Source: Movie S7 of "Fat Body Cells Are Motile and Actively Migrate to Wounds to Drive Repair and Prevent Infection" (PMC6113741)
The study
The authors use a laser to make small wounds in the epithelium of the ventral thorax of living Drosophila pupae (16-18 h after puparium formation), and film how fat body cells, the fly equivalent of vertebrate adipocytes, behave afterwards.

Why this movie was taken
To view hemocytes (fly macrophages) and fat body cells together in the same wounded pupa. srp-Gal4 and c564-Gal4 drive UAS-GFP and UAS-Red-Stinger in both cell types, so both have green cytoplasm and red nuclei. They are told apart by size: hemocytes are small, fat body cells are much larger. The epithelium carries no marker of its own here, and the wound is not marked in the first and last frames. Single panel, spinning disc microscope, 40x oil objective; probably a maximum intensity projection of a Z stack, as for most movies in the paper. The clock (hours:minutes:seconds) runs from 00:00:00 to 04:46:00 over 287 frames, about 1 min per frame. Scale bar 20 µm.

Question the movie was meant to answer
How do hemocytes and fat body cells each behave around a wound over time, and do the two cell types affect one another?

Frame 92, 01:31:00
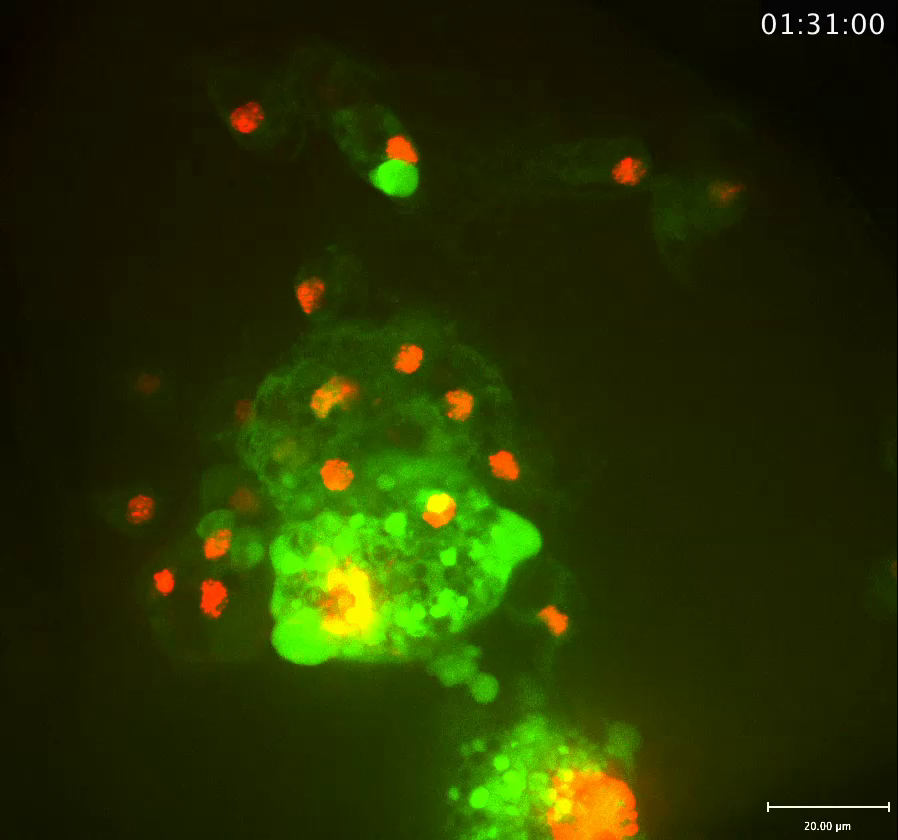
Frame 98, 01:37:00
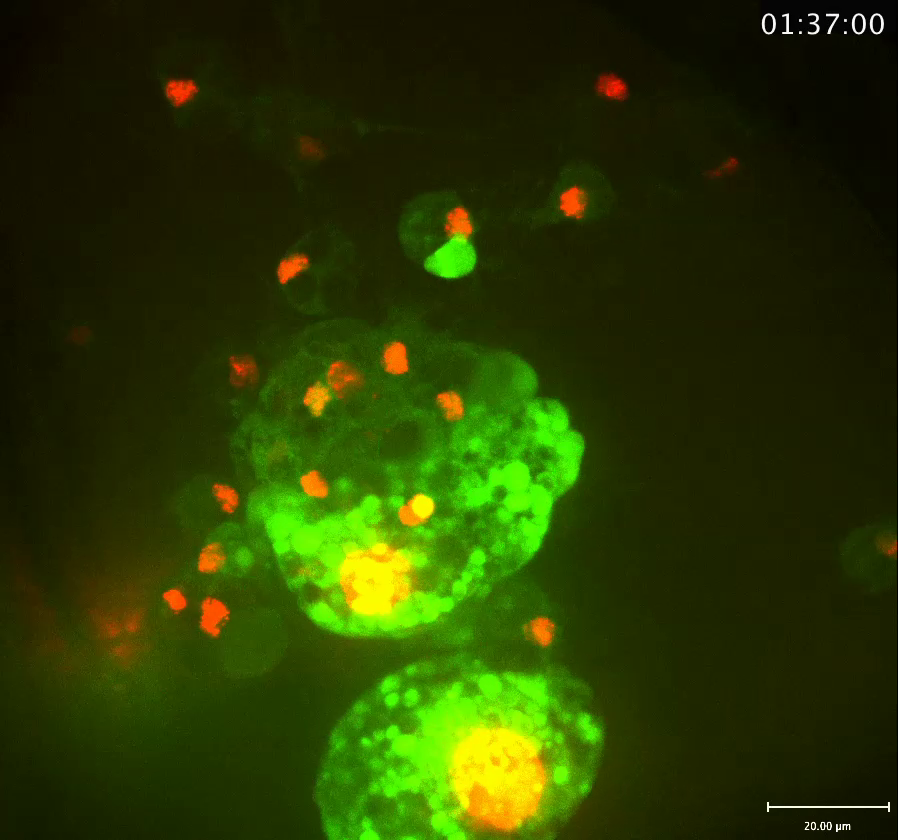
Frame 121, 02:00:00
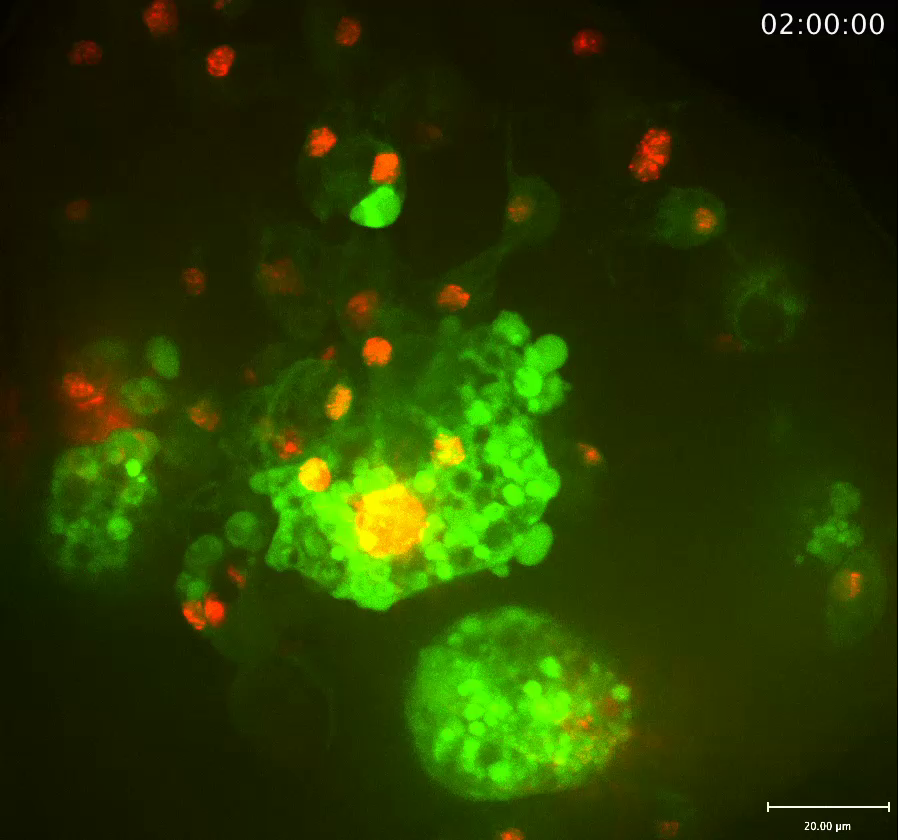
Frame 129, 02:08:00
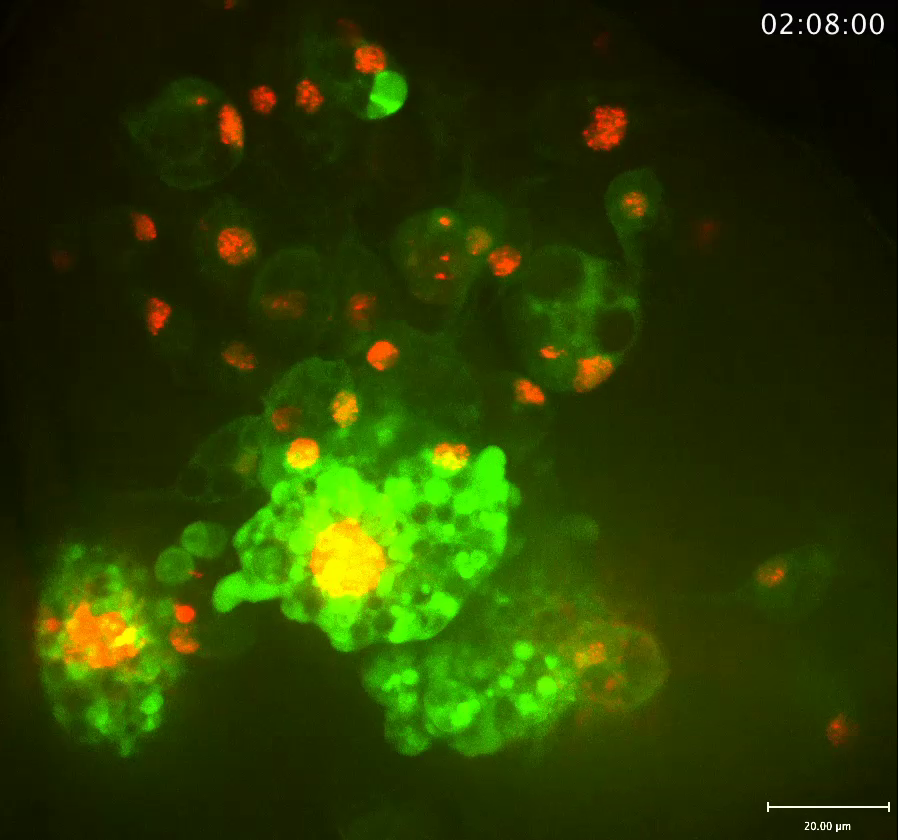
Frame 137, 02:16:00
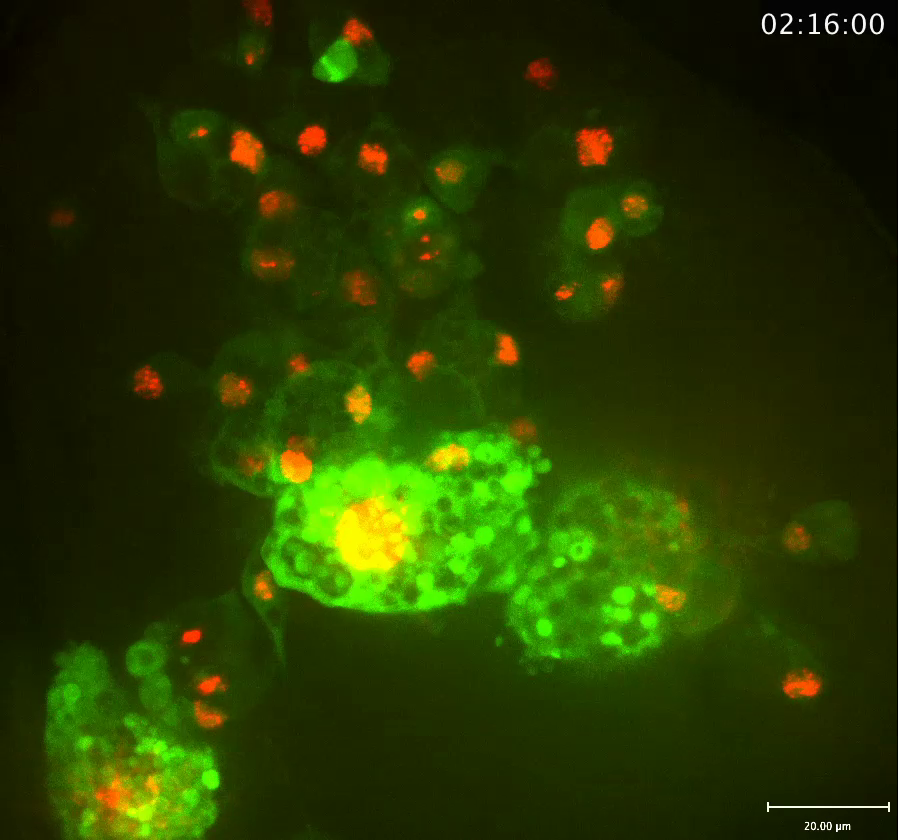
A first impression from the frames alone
Wound-docked fat body cell reshapes by large blebs, with granules and then the nucleus following. Seen: smooth, granule-poor lobes appear once the cell meets the hemocyte cluster (about 01:28-01:31). They reappear on alternating sides, and granular cytoplasm fills them. At 03:19-03:34 one lobe grows to about 24 µm with dark inclusions, while the nucleus stays put for minutes and then moves about 18-20 µm. Background knowledge: fat body cells are described as swimming by rear actomyosin waves. Inference: contact or confinement at a wound may switch them to a pressure-driven, bleb-based mode that lets a very large cell fit around obstacles.

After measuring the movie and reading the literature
Fat cells bubble while plugging a wound
Once a giant fly fat cell settles at a skin wound its edge keeps throwing out large smooth bubbles that fill with granules, a behaviour the source paper already reports, pictures and reads as the cell wedging itself into the wound.

The mechanism cannot be tested in this movie: there is no actin, myosin or membrane marker, no inhibition at the wound and no unimaged control. What follows is shape only, in one pupa.

The first fat body cell swims in smooth and nearly round, trailing a ragged granular tail. From frames 91-92 clear, granule-free spheres bulge out on both sides; in about three followed by eye, granular cytoplasm replaces each within one to three minutes. Outline solidity falls from 0.92-0.97 on approach to 0.75-0.88 in later isolated windows. The largest lobe starts as a knob at frame 200 and is about 24 µm wide by 209. The nucleus stays within about 6 µm until 212, then moves about 22 µm by 216, while nearby hemocyte nuclei do not. The observation is sound.

Several measurements weaken the proposed switch. The nucleus returns by frames 219-223, so in the one excursion measured the cell jostled rather than crawled. In projection the cell touched a hemocyte by about frame 64-72 and the cluster by about 80, at least ten minutes before its first lobes. Protrusion area before and after overlaps. The docked cell is nearly round again at 257-266. Three of three other fat body cells examined for lobes had them without being docked, though another undocked cell was smooth at 176-184. Two of the three lobed cells lie close to hemocytes or another fat body cell, and the epithelium is unmarked, so contact is not excluded as a trigger.

Docked cells are knobbly in two of three other movies that show one, mmc3 and mmc9; mmc5 is unclear. In mmc4, one unwounded cell makes broad lobes with a bright actin neck. The necked, quarter-hour lobe here may be such a wave rather than a bleb.

The source paper already reports the finding: cells reach the wound without blebbing, then 'within the vicinity of the wound produced extensive blebs as if jostling to become more firmly wedged into the wound gap', and Figure 5E shows one cell before and after, blebs arrowed. The later companion paper sees only very rare small blebs in unwounded swimming cells. Switches to bleb-based motility are known in other cells (abstracts only).

What is left is small: granule refilling, one reversible nuclear excursion, and lobes on nearby undocked cells, which 'vicinity' may already cover. Light stress remains possible. Real, but in the source paper; scored low.

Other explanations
1. The ordinary actomyosin wave squeezing out lobes (about 25% as main cause of the 200-216 lobe, which has a neck and lasts about 15 min; can coexist with blebs). For: 1 unwounded cell in mmc4 makes large lobes with a bright actin neck. Against: the 1-2 min smooth spheres at 91-103 look different. Untested without actin.
2. Light stress (about 15% as contributor). For: blebs seen after about 90 min of one-minute imaging. Against: the docked cell rounds up again at 257-266 despite more light. Every movie was imaged, so not excluded.
3. Contact or confinement as trigger (about 30%). For: one cell's timing, roughly. Against: the delay after hemocyte contact, and lobes in 3 of 3 other cells. The late cell is apart from the cluster in projection; the second and left cells lie close to hemocytes or another fat body cell, and epithelial contact is invisible.
4. A soluble wound signal acting nearby (about 30%); untested.
5. Projection or saturation artefact (under 3%).

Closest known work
Nearest, opened: PMC6113741 (source): same cells, same setting, same before/after contrast, same wedging reading. Left over: granule refilling (about 3 lobes), one reversible nuclear excursion, lobes on 3 cells that are not docked.
Opened by passage: PMC12148041: unwounded swimming FBCs keep a rounded front and 'only very rarely' show small blebs at random places; Rok, myosin and Rho1 power swimming. Supports a contrast with wound cells, but does not test blebbing at wounds.
Abstracts only: PMC4328143 (contractility switches zebrafish progenitors to stable-bleb motility), PMC10110502 (germ cells change blebbing with tissue context), PMC6391022 (cytoplasm flows into inflating blebs).

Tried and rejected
A texture-based smooth-lobe detector marked saturated patches and hemocytes, so it was dropped and no bleb rate is given. Whole-field segmentation merged touching cells, so only isolated windows were used. The late cell's protrusion area at 279-281 was ignored because the cell is too small for the opening measure. My first draft said contact with hemocytes is not required; that was too strong and is narrowed. Literature searches: checks.

